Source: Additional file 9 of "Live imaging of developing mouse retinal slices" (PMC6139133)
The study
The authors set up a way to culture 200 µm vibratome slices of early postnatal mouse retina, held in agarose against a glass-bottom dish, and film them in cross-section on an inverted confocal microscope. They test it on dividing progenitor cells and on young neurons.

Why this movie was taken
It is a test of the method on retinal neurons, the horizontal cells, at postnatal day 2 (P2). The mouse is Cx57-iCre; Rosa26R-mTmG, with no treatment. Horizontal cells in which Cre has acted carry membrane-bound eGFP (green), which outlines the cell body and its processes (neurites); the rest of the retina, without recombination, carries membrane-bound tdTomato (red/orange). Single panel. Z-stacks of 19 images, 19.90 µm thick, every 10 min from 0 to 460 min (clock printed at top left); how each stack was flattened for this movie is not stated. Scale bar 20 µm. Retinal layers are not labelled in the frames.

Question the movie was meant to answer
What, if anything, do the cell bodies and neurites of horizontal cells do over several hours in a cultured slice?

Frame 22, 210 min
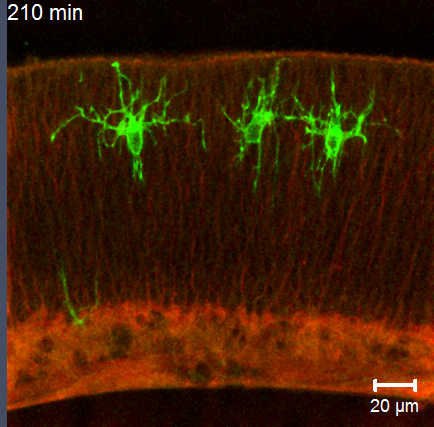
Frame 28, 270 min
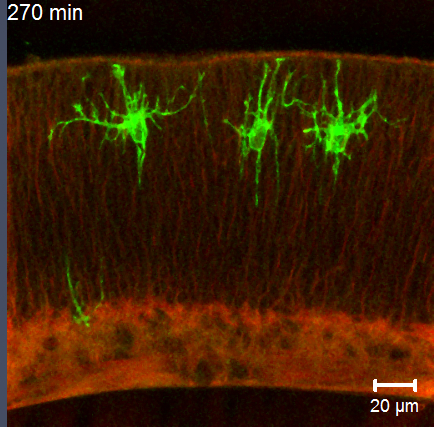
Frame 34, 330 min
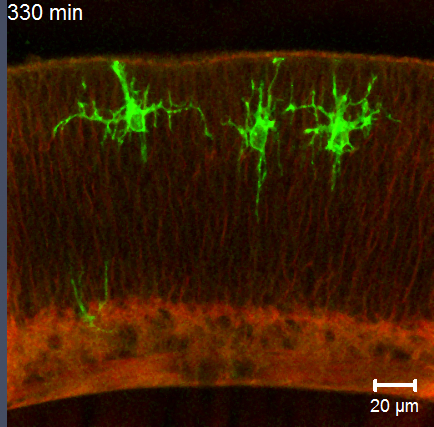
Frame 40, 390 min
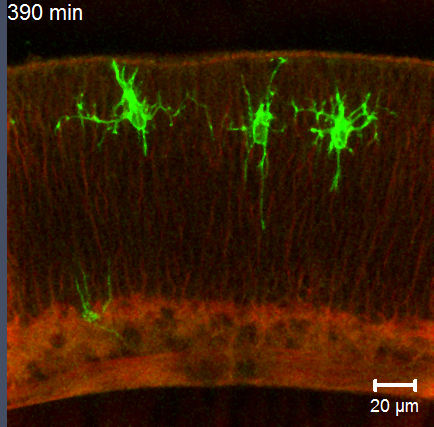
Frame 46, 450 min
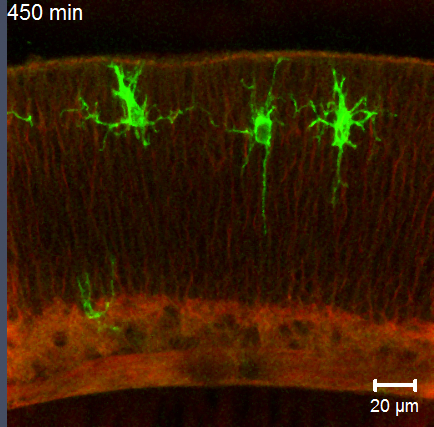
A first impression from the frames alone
The isolated soma reverses from sinking to rising as several apical branches give way to one thick trunk at the surface. Frames: the soma hangs below its lateral branches until about 220 min. It then rises to their level by about 310-330 min and keeps edging apically. Over the same period a thin, swollen-tipped apical process (130-220 min) becomes a broad tapered trunk to the surface, and the inward process shrinks. The apical surface and the other two somata do not make the same move. Established knowledge: horizontal cells reposition radially during development, and bidirectional movement is described in zebrafish. Inference: the trunk could be a leading process that anchors and pulls the soma, or cytoplasm and membrane could simply flow into it. A reversal with a visible process change in a P2 mouse cell is worth following.

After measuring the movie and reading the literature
A young retinal neuron sinks, then climbs back
In a cultured slice of newborn mouse retina, one horizontal cell's body (1 of 3 filmed) sank by about 5 micrometres and then climbed about 13 micrometres towards the outer surface while its upward process thickened; its two neighbours also moved up and down by smaller amounts, although the paper says these cell bodies showed little movement.

First, what could not be tested. The movie is flattened, so tilt in depth is not excluded. Tracking of neighbouring red cells failed its own control. Nothing here tests cause.

In 1 of 3 horizontal cells the soma clearly reverses. Its nucleus-sized dark centre and the membrane beneath it sink by about 4-5 µm over 220 minutes, then climb about 13 µm by the end, fastest near 280 minutes at about 0.13 µm per minute. The outer surface above stays within a pixel. The inner layer edge moves outward by about 3 µm, which would carry the soma by about 1 µm if the tissue is squeezed evenly (the last step is inference).

The first reader was wrong that the neighbours stay put. All 3 of 3 somata end 7-10 µm nearer the surface. The other two also turn briefly, with inward legs of about 3.6 µm, near the reading error. The isolated cell is the largest case, not a different kind of cell.

Its turn goes with an exchange of processes. A stout process below the soma grows during sinking and withdraws after the climb has begun. Signal near the surface rises together with the soma, and the middle of the process broadens about 50 minutes later, when most of the climb is done. A process also reached the surface while the soma was sinking, so attachment alone does not predict a rise. The neighbour with a lasting inward process ended higher too. These results speak against the broad trunk as the starter of the movement; they do not identify what is.

The paper says somata showed little movement. Its stated distance measure is between centres of mass of arbor territories in flattened images. It does not follow somata and barely registers radial motion: a 34-pixel climb changes the distance to the neighbour by 0.6 µm. The plot cannot support the sentence for radial movement. This is the most useful result.

In the one independent horizontal-cell movie, 2 of 2 somata rise and sink by several micrometres, but partly together and without a trackable surface, so repetition is not established.

The nearest work opened is in zebrafish, where horizontal cells move both ways and fine-tune depth last (PMC4529032). Mouse rod nuclei also move both ways at this age. What remains new is one live example in mouse; a key mouse paper could not be opened. The original stacks, with soma depth measured from the surface in all three retinas, would settle it.

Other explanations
1. Tilt or movement in depth seen as rise in projection. For: the trunk leans, the nuclear outline blurs by frame 47, GFP falls late. Against: sinking and rising share one axis and the nuclear outline stays clear through frames 23-45. Not testable without the stacks. About 0.15.
2. Whole-tissue displacement. For: all 3 of 3 somata end nearer the surface, the inner edge rises 2.9 µm, tissue slides right 13-16 px apically and 22-31 px at the inner side. Against: still surface, expected passive rise about 1 µm, and different timing in the three cells. Minor contribution likely; about 0.1 as whole cause.
3. Passive displacement by neighbouring nuclei. Rod nuclei move both ways in mouse at this age (PMC8356022). Untested here without nuclear labels; about 0.3, as a possible cause of a real movement.
4. Slice stress or retraction. For: territories of HC #2 and #3 shrink in Fig. 7f. Against: new growth continues and no blebs were seen in this cell. About 0.2 as a contributor.
5. Preparation for mitosis. No rounding or division in the movie. Low.
(3 and 4 can coexist with real movement, so the figures do not sum to 1.)

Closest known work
Nearest opened: PMC4529032 (passages; zebrafish, live). Horizontal cells go basal then apical, are multipolar with frequent direction changes, fine-tune apicobasal position last; 5 of 22 stray into the photoreceptor layer. Same: radial reversal and late apical adjustment. Left as new: one live example in postnatal mouse, with the order of soma and process changes.
PMC9208757 (passages; zebrafish). Bidirectional amoeboid-like migration with dynamic protrusions. Differs: fish; for a tracked cell, quartile speeds 0.38 and 0.93 µm/min, faster than 0.13 here.
PMC8356022 (passages; mouse P1-P10 explants). Rod nuclei move apically fast and basally slowly, anchored by an apical process. Same tissue and age; differs in cell type.
PMC2919532 (passages). Mouse horizontal cells change from radial to lateral shape, adult-like by about P5; no live soma track in the passages read.
PMC13079198 (keyword passages). Cultured horizontal cells; no soma depth in the passages read.
PMC2743396 (Huckfeldt 2009, transient neurites of mouse horizontal cells): not in the open collection, unchecked, so mouse novelty is uncertain.

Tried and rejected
Automatic ring-filter tracking lost all three somata; replaced by gridded reading plus refinement. Vertical block matching recovered a synthetic 23 px drift only in part; discarded and layer edges used. Surface tracking in Additional file 11 failed. Lead-lag correlation was not relied on, because trending signals correlate at many lags, and near-surface signal correlated better at negative lags (up to 0.94) while mid-width correlated better at positive lags (0.89). Lateral-arm height was too noisy, so the reader's 'rises to the level of its branches' rests on the eye only. My first draft said only HC #1 reversed; the lower-membrane tracks of HC #2 and #3 contradict this and it is withdrawn. Searches found no direct match for a live reversing mouse horizontal-cell soma.

